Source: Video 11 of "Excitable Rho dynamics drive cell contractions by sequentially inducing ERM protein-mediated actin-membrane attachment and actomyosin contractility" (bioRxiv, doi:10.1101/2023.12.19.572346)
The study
The authors film single, unpolarized HT-HUVEC (hTERT-immortalized human umbilical vein endothelial cells) with fluorescent reporters, and ask how the small GTPase Rho and its effectors relate to local movements of the cell edge.

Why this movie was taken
It is part of the inhibitor tests of the link between non-muscle myosin II and Rho. The cells stably co-express the RhoB sensor, a FRET probe mainly at the plasma membrane, and mRuby3-MLC (tagged myosin regulatory light chain), which is cytoplasmic when inactive and forms distinct puncta when incorporated into myosin filaments. ML7 (20 µM), an inhibitor of myosin light chain kinase, is added at 5 min. Left: RhoB sensor localization (labelled Membrane, grey). Centre: Rho sensor FRET/CFP ratio, reporting Rho activity, scaled 0.5 to 1.5. Right: mRuby3-MLC intensity. The colour maps are not described; presumably blue is low and yellow high. One frame per minute, printed clock 0 to 64 min. Scale bar 20 µm.

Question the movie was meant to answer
Do Rho activity, myosin light chain distribution and cell shape change after ML7 is added, and if so when and where in the cell?

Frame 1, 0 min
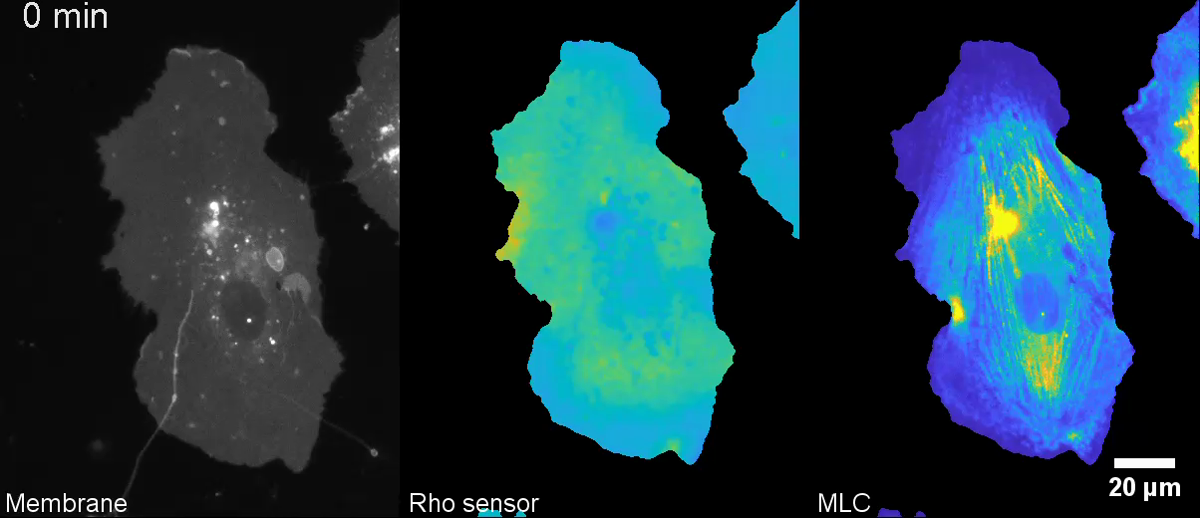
This endothelial cell is spread, unpolarized and under contractile load, still 5 min before ML7. Active, GTP-bound Rho recruits effectors such as ROCK, which raises MLC phosphorylation directly and by inhibiting myosin phosphatase, while mDia formins build actin. MLCK phosphorylates the same light chain in response to Ca²⁺/calmodulin. Phosphorylated myosin II assembles into filaments that pull on actin. ML7 should therefore remove the MLCK input while leaving ROCK in place, testing whether losing myosin activity feeds back on Rho and on the edge.

Myosin is already assembled: mRuby3-MLC lines up in beaded stress fibres along the cell's long axis, densest on either side of the nucleus, whereas the broad lamellae at both ends contain little. A compact MLC patch sits in a concave stretch of the side edge, probably a locally contractile site. The brightest MLC mass, beside the nucleus, overlaps RhoB-sensor vesicles, so it may be an endosomal or Golgi-region accumulation, or signal crossover, rather than filaments.

Rho activity is moderate and uneven. It peaks along one side margin, adjacent to the MLC patch but not on it, and is lower in the end lamellae and around the nucleus. One frame cannot show whether that margin is retracting.

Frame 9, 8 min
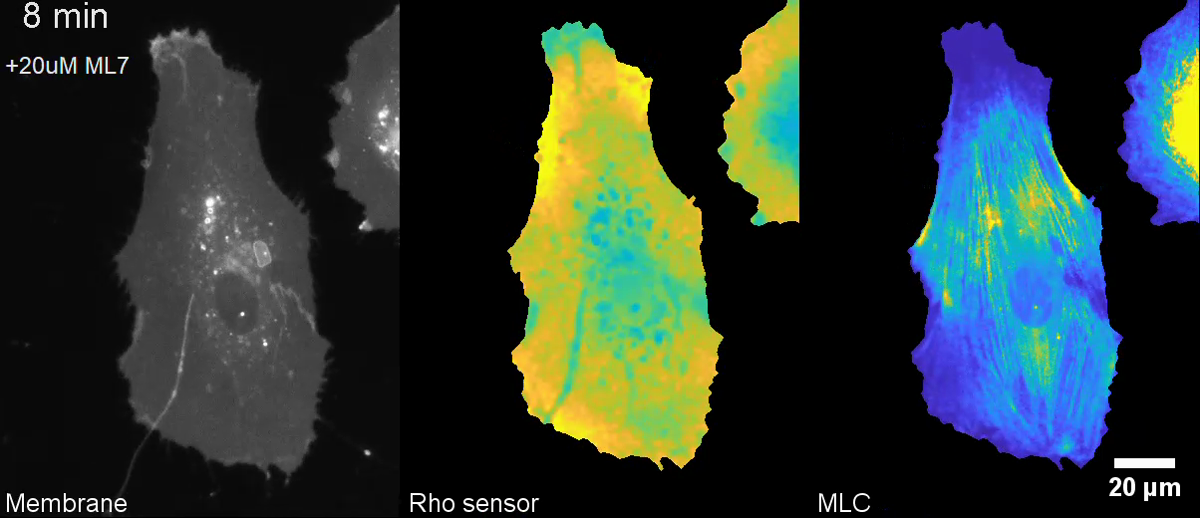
Rho activity jumps across the whole cell at ML7 addition, so loss of MLCK input does not shut Rho down. The mean ratio climbs from about 1.03 to 1.23 in the first ML7 frame, peaks at 6 min and is barely lower by 8 min. Before the drug, Rho was already strengthening along the side margin, which was drawing in at about 1 µm per minute. By the first ML7 frame that corner has collapsed by several micrometres, Rho stays highest along the withdrawn edge, and MLC then gathers in its new concave margin. The ruffled tip beside that corner advances until 6 min, with Rho staying low, then starts to slip back. The former side notch has filled in.

The neighbour's ratio also rises, but more gradually, and perinuclear areas stay low, so a uniform optical offset is unlikely. The field shifts as the drug goes in, so handling or a pause may exaggerate the step. Rho could rise because inhibited myosin no longer restrains activators such as GEF-H1, a feedback known in other cells (PMC7710677); off-target kinase inhibition is an alternative.

Stress fibres persist, perhaps maintained by ROCK. The MLC mass beside the nucleus and the notch patch shrink abruptly, suggesting that myosin redistributes; RhoB vesicles persist there, which weakens signal crossover as the explanation.

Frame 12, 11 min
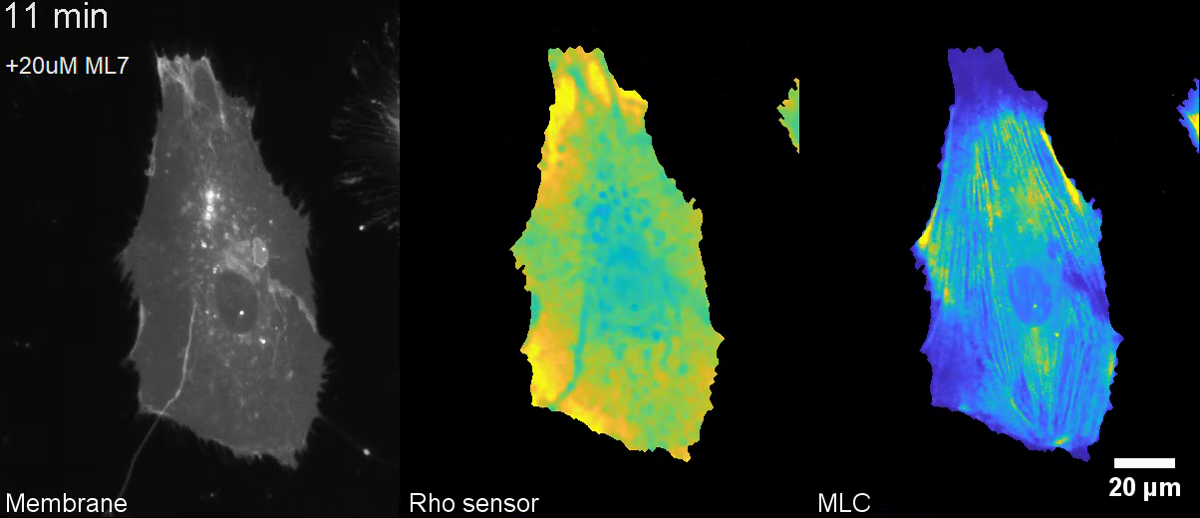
The cells still contract forcefully under ML7, so blocking MLCK has not removed their pulling power; ROCK probably sustains it. The neighbour's edge draws in steadily, costing it about a fifth of its visible area between 8 and 10 min, then most of the remainder withdraws within a minute, leaving a fan of retraction fibres still stuck to the substrate.

In the main cell, the ruffled tip that had just stopped advancing pulls back with increasing speed, from about 1 to 4 µm per minute. Rho rises there as it withdraws, over low MLC, so this local Rho rise does not need dense myosin filaments. Folded membrane could distort the ratio slightly.

The cell-wide Rho rise fades through the middle of the cell but persists in the myosin-poor corners and one side margin. MLC instead strengthens along two concave edges where Rho is only moderate, probably peripheral arcs under tension, and stress fibres remain. This persistent contractility weakens the idea that Rho rose simply because myosin activity was lost.

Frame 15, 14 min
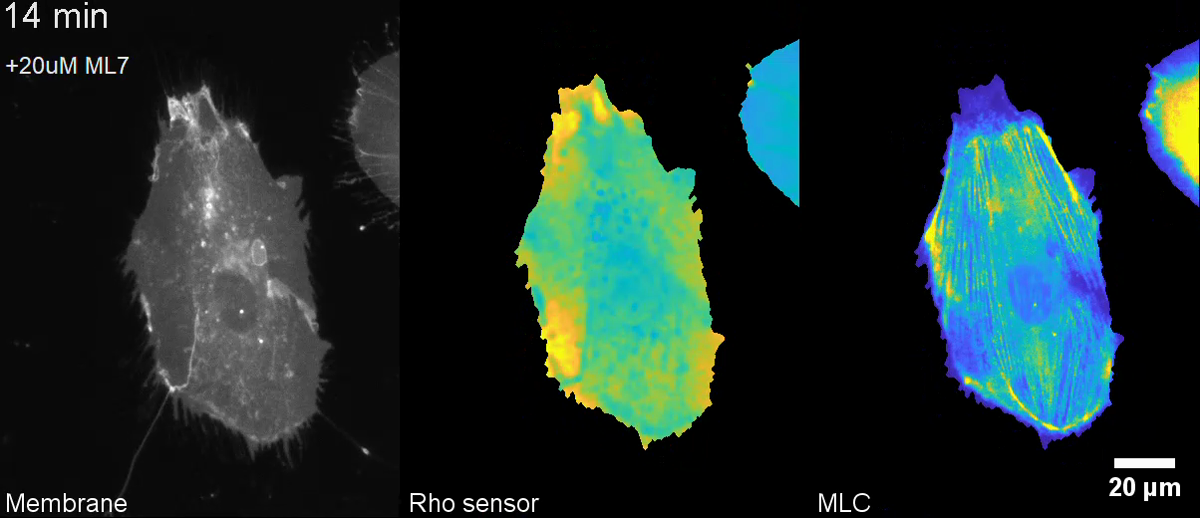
The two cells now behave oppositely. The neighbour's collapse was transient: between 12 and 13 min its Rho activity drops sharply, and it spreads back over its retraction fibres with a smooth, rounded front. Lower Rho probably permits Rac-driven protrusion. Its intense central MLC may largely reflect a thick, contracted cell body.

In the main cell, Rho keeps declining, remaining high in patches at the myosin-poor corners and side margins. The end opposite the ruffled tip draws in, leaving retraction fibres, and MLC builds a transverse arc along it, where Rho was high at 11 min and has since faded. Rho activity thus precedes myosin assembly here, as expected if ROCK sustains light-chain phosphorylation, though sweeping of existing filaments inward could contribute. The ruffled tip still withdraws, but more slowly.

From 13 min a small protrusion emerges beside the MLC-rich side edge, itself low in Rho and MLC. ML7 has still not dissolved myosin filaments, whose stress fibres and edge bundles remain.

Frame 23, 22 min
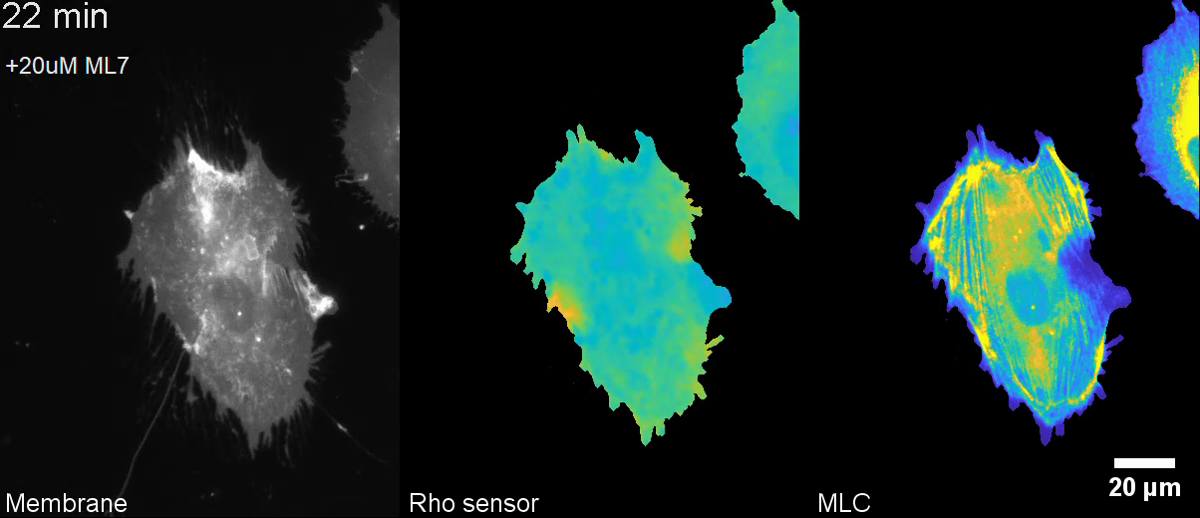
The main cell keeps contracting while Rho falls, so its myosin arrays now persist without high Rho beside them. The cell has lost more than 40% of its starting area. The formerly ruffled tip withdraws into a concave margin strung between two stress-fibre anchor points, leaving retraction fibres. MLC thickens in the flanking bundles, although Rho along one has become low. Long-lived filaments or residual ROCK activity could explain this. The diffuse MLC around the nucleus also rises, but the total MLC signal hardly changes, so the same protein is probably being packed into a smaller, thicker cell.

Rho narrows to local sites. The large patch on the side margin shrinks as that edge retracts and an MLC bundle strengthens there, again consistent with Rho preceding myosin assembly.

On the opposite side, the small early protrusion does not last. From about 18 min a new one grows from a zone beside the nucleus that was already MLC-poor, ruffled and low in Rho. Rho rises at its border as stress fibres pull back from this zone, suggesting local cortical weakness plus Rac-driven actin growth.

The neighbour's respreading stalls at about 16–17 min as its Rho recovers, and its visible area then slips back slightly, so low Rho may have been permitting that advance.

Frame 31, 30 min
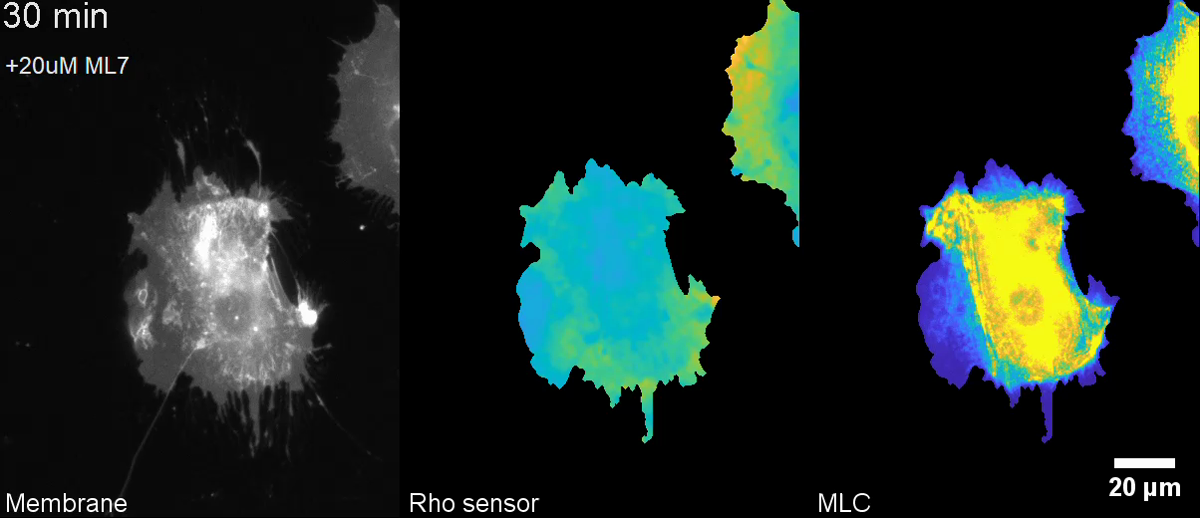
The main cell is pulling its body together while its margins take turns protruding and retracting. Both ends draw in, leaving retraction fibres, until by 28 min the cell covers less than half its starting area; new lamellae then offset further loss. MLC signal rises across the body, even over the nucleus, while individual stress fibres blur. Thickening would explain this; release of soluble MLC from filaments as ML7 acts could contribute, and the saturated signal cannot separate them.

Along the side margin that held the strongest Rho patch, Rho fades by 25 min as the edge retracts against a strengthening MLC bundle. From about 28 min a broad lamella bursts out beyond that bundle, low in Rho and MLC and with ruffled membrane. Local Rho decline precedes this protrusion, probably permitting Rac-driven actin growth. The formerly concave end starts a smaller, similar protrusion.

The opposite side does the reverse: its low-Rho protrusion splits from the body at 26 min and shrinks as Rho rises and MLC reaches it. The stalled neighbour pushes out low-Rho lobes from 24 min as its Rho dips; they draw back as edge Rho climbs by 29 min, over MLC-poor cortex.

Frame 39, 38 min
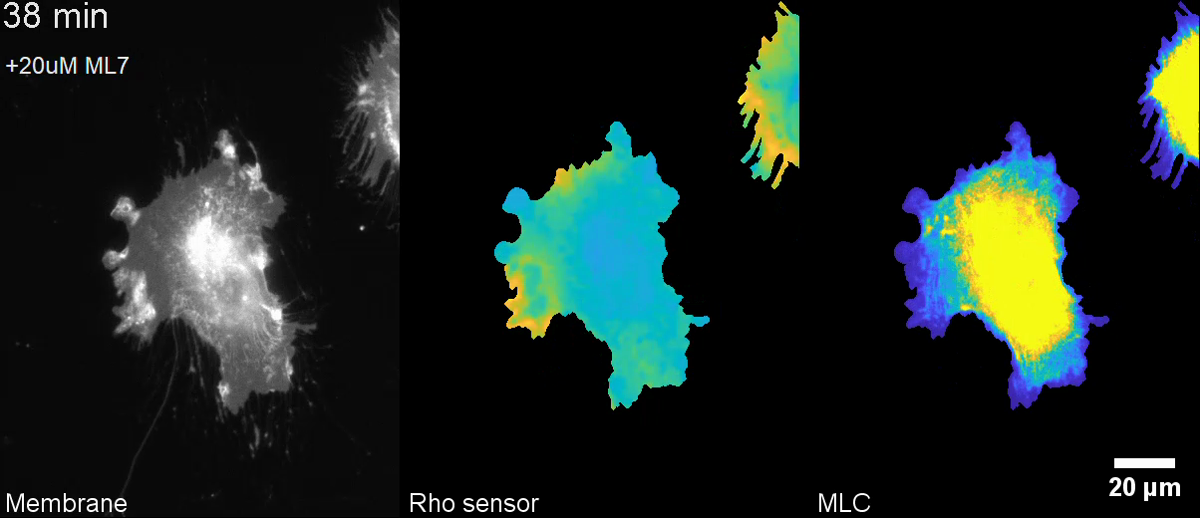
The main cell loses its fibre-framed shape as its long edge bundles lose definition, the clearest myosin reorganization so far. The transverse MLC arc and the side bundle stay sharp to about 34–35 min, then blur, leaving a saturated central mass and a few short streaks by 37 min. Late filament disassembly under ML7 is plausible, but fibres losing their anchors in a thickening cell could look the same. Protrusion does not wait for this loss: low-Rho lamellae advance beyond the intact arc from 31 min and from the opposite end by 33 min. The pointed, MLC-rich corner beside that end pulls in between 35 and 37 min.

The broad side lamella ends its protrusive phase. Rho appears at its rear corner by 33 min, before the nearby margin caves in at 35–37 min, then strengthens along its ragged, MLC-poor edge. Rounded, low-Rho protrusions nearby are perhaps blebs.

The neighbour retracts with high edge Rho, leaving retraction fibres, so both cells still contract.

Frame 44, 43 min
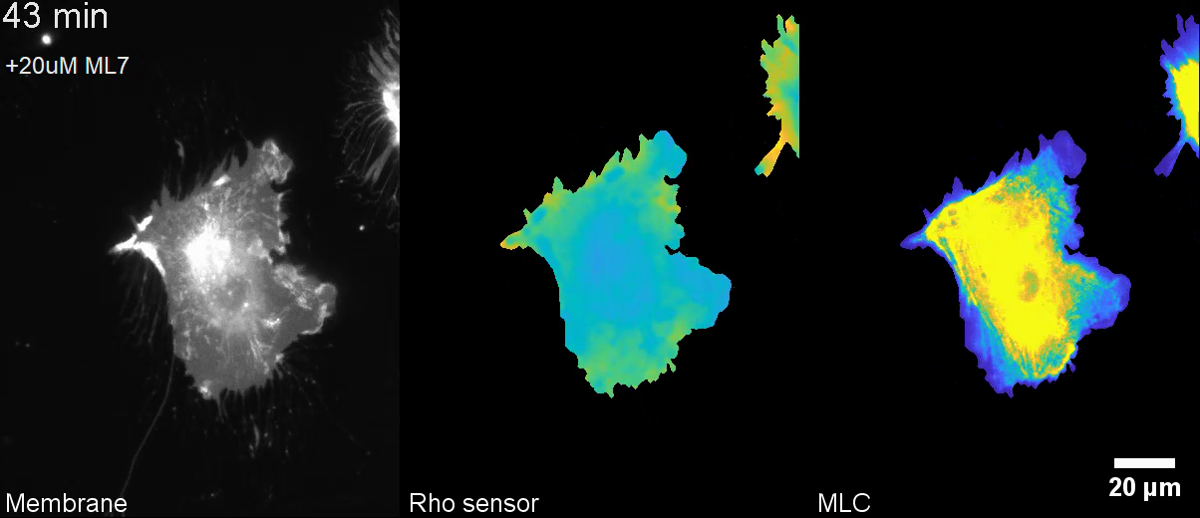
The main cell is again building contractile bundles more than half an hour into ML7, so MLCK inhibition has not blocked myosin assembly. The high-Rho side lamella collapses between 38 and 41 min into a pointed corner with retraction fibres and folded membrane. MLC then lines both flanking edges as bundles converging on that corner, while Rho fades except at the tip. At the far end, Rho peaks at one corner around 40 min as it draws in, and an MLC arc appears there by 42–43 min as Rho declines. Both sequences fit Rho acting through ROCK, though compaction could also concentrate filaments. The new bundles weaken my earlier suggestion of late filament disassembly.

A low-Rho, MLC-poor lamella emerges from the opposite side at 40 min and keeps advancing, probably by Rac-driven actin growth. Another, begun at 39 min, turns ragged and withdraws by 42–43 min as Rho rises at its edge.

The neighbour keeps retracting, leaving a high-Rho, MLC-poor tail.

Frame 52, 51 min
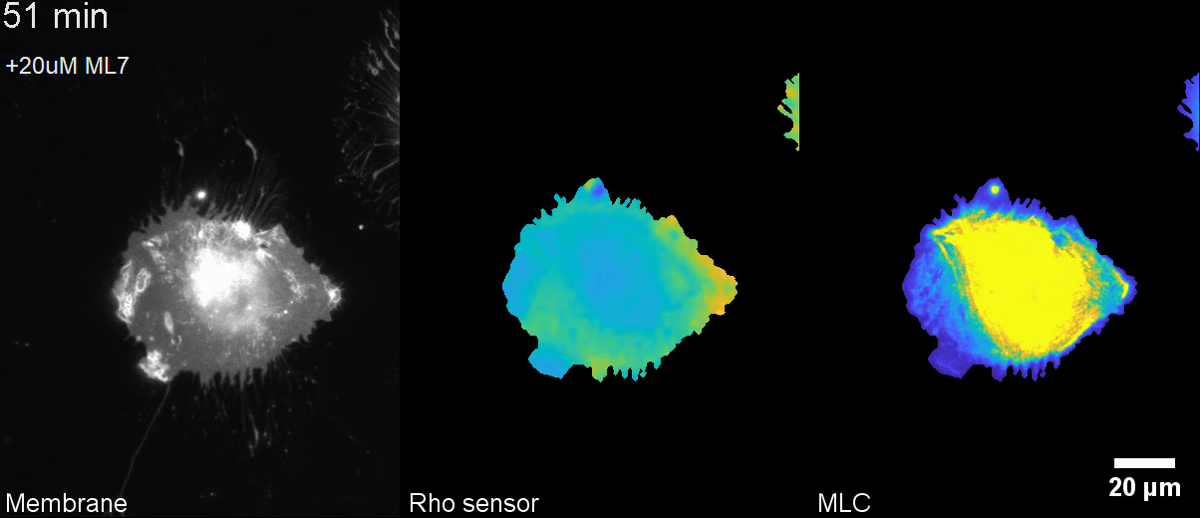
The main cell rounds up without getting much smaller: its area stays near 45% of the start while thin margins swap between protrusion and contraction, so 46 min of ML7 has stopped neither. The low-Rho lobe at one corner narrows to a stalk and turns Rho-high by 46 min, then is drawn in by 50 min. Its own MLC stays low while MLC builds at its base, so pulling probably comes from the adjoining cortex.

The long side lamella advances until about 49 min, ever more slowly. Rho climbs steeply along its tip between 47 and 49 min, while the tip is still at its furthest reach, and the tip then draws back by about 5 µm by 51 min as a sharp MLC arc brightens. Rho therefore rises before the retraction, as reported in other cells (PMC8942371). A faint MLC spot was already there at 46 min, before the strong Rho rise, so Rho may reinforce early myosin assembly rather than always start it.

On the opposite side, a ruffled, low-Rho lamella spreads beyond the intact MLC bundle and around the pointed corner, whose tip Rho has faded. MLC now saturates over the nucleus, consistent with thickening. The neighbour withdraws almost out of view, leaving retraction fibres.

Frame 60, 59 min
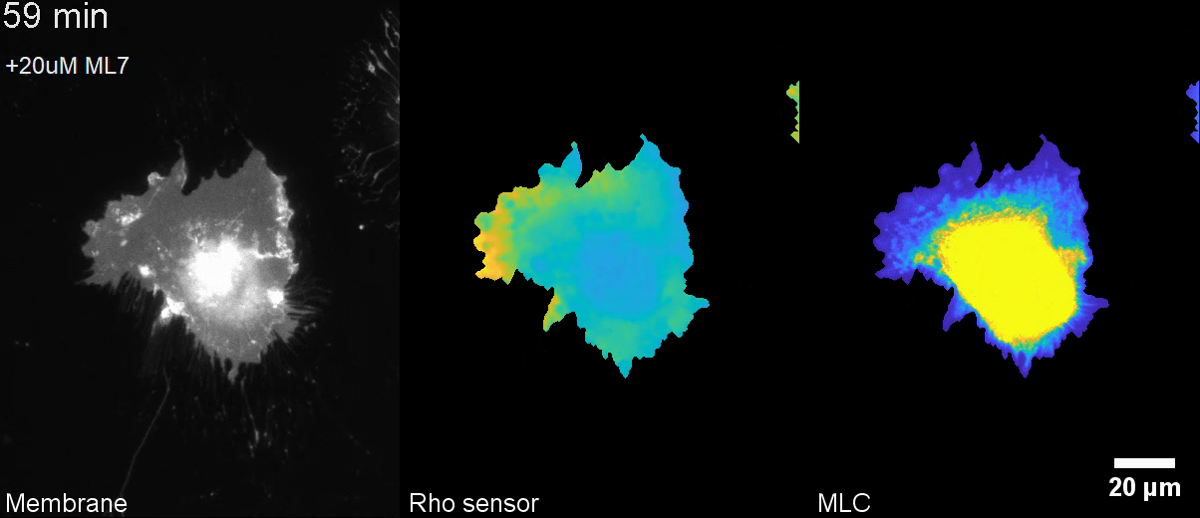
The main cell replaces its contracted corner with new lamellae elsewhere, so Rho-linked contraction and protrusion are still cycling 54 min into ML7. The long side lamella, already Rho-high with an MLC arc, collapses between 52 and 54 min. Its arc merges into the saturated body, and Rho there then fades, as in earlier retractions.

By 54 min a smooth, low-Rho, MLC-poor lamella has emerged beyond a former MLC-rich margin. It widens around the adjoining side by 58–59 min, probably by Rac-driven actin growth. The old pointed corner and its bundle blur as lamella surrounds them, suggesting local loss of tension or filament disassembly.

The small stalked lobe stays low in Rho until 54 min, while Rho rises at its base. Rho invades the lobe by 56 min, and it is nearly drawn in by 59 min, again with little MLC of its own. The neighbouring lamella then turns ragged and Rho-high at its tip, with MLC puncta gathering near its base. The first new lamella also becomes jagged as Rho rises modestly along part of its edge, perhaps starting to retract.

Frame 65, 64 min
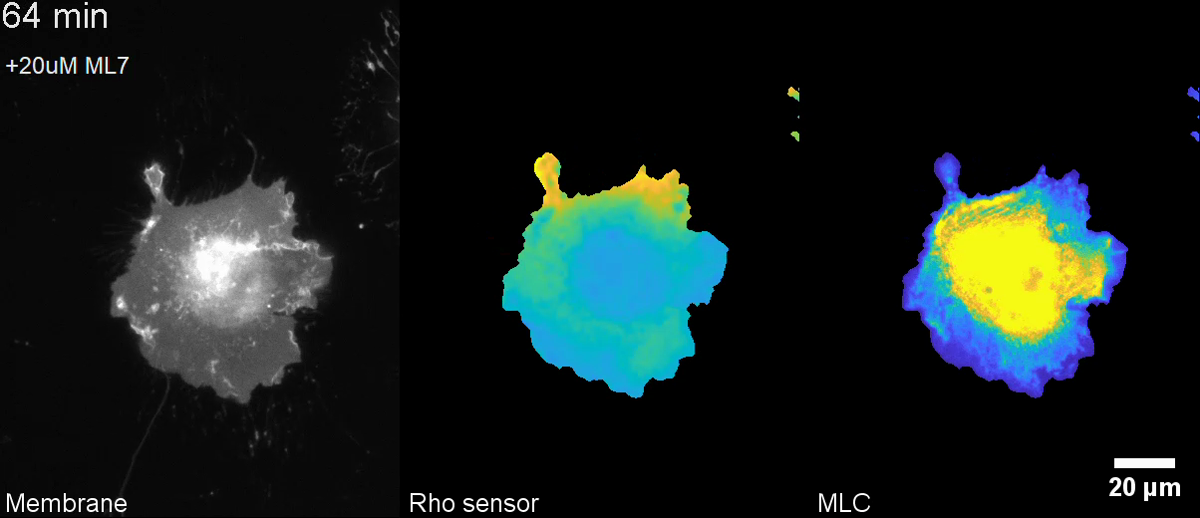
The main cell ends the movie respreading on most sides while it contracts on one, so 59 min of ML7 has abolished neither behaviour. The ragged, Rho-high side lamella withdraws between 59 and 63 min. Rho spreads along the adjoining concave margin by 61 min, and sharp parallel MLC arcs then strengthen there through 64 min. Rho fades at the collapsed corner as its MLC arc brightens, again fitting Rho acting through ROCK. A new lobe on this margin stays low in Rho until 61 min, then becomes stalked and Rho-high by 63 min with little MLC of its own.

From 61 min, low-Rho, MLC-poor lamellae expand elsewhere and merge into a rounded front by 64 min, probably through Rac-driven actin growth. The saturated central MLC begins to break up, consistent with thinning as the cell spreads.

One advancing lobe is rich in MLC despite low Rho, perhaps because thick cytoplasm or existing filaments move into it, so MLC abundance alone does not predict retraction.

